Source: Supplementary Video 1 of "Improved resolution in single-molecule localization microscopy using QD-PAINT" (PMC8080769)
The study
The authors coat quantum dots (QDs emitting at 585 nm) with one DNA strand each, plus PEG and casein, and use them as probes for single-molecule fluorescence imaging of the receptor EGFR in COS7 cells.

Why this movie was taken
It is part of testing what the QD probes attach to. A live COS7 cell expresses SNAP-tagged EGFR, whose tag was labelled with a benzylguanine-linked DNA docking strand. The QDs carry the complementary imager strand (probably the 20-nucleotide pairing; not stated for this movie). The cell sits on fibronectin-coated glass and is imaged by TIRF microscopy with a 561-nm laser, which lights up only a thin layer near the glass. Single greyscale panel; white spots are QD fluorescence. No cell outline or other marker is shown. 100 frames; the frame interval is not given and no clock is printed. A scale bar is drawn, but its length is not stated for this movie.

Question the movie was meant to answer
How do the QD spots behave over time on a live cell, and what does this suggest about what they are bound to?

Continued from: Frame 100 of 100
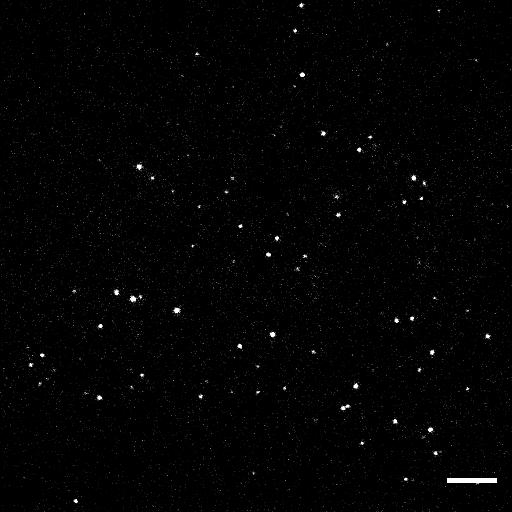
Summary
EGFR diffuses in the plasma membrane, and a QD hybridized to its DNA-labelled tag should report the path of one receptor. About sixty to eighty QDs are visible near the glass at the start and a similar number at the end, so losses and arrivals stay balanced. The probes fall into two populations. In every stretch about 37–47% of the brighter ones move; the rest hold still, and at about ten sites a QD is seen at the same position in frames 1 and 100. Mobile probes take steps of about 0.03 of a scale bar per frame. Their mean squared displacement grows almost in proportion to time for some twenty frames, as in a random walk, and those followed for at least forty frames range over 0.15–0.45 of the bar. Stage drift stays below about 0.01. Many held probes go dark and return in place (frames 28–29, 55–56, 81–82), which is most simply blinking. Larger apparent hops were mostly exchanges between separate probes. Very bright, unstable objects, probably QD clusters, visit and leave (frames 10–15, 55–67, 90). Because the interval and bar length are unknown, no diffusion coefficient can be given.

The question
The movie answers it largely. Close to half of the QDs diffuse slowly yet remain compact, which argues against both free QDs and adsorption to glass. In the paper's fixed-cell movie (Supplementary Video 2), only a few per cent of comparable probes move, and QDs on the bare glass beside the cell stay pinned. The motion here therefore needs a live membrane, and attachment to slow membrane components, plausibly EGFR, explains it best; frames 33–37 and 80–84 show it clearly. The motionless QDs could be trapped receptors, adsorbed probes, or QDs hindered in the narrow gap under the cell: in neurons, DNA-tethered QDs on a lipid were immobile more often in the lower than the upper membrane (17% against 2%, PMC13310573). No frame identifies EGFR, and the fixed cell does not test specificity. Live cells lacking the docking strand would be the decisive comparison.

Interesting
First, fixed and mobile probes lie side by side throughout (frames 37, 91) and form two separate groups rather than one broad range. This could mean local receptor trapping, for example in clathrin-coated pits, where immobile EGFR has been found (PMC4648588), or glass adsorption. The coexistence is certain, the cause is not. Imaging labelled clathrin together with the QDs, with a no-docking-strand control, would test it.

Second, the mobile probes move independently. A few neighbours creep the same way (frames 17–24, 84–91), but over the whole movie nearby movers show no shared direction, so carriage by flowing cortical actin is not supported. Confidence is fairly high for flow shared over about a scale bar. It is low for cortical fences that merely confine each receptor, which latrunculin and faster imaging would test.

Third, the pace of single carriers is uneven: some hold still and then move (frames 24–37), others move and then stall (frames 61–67, 80–91). About a quarter of the longer moving paths vary in pace more than simple diffusion should allow. This suggests temporary confinement, with moderate confidence because close pairs and blinking can distort paths. Known-interval imaging of less-blinking probes, with or without EGF or a kinase inhibitor, would show whether receptor activity sets the pauses.

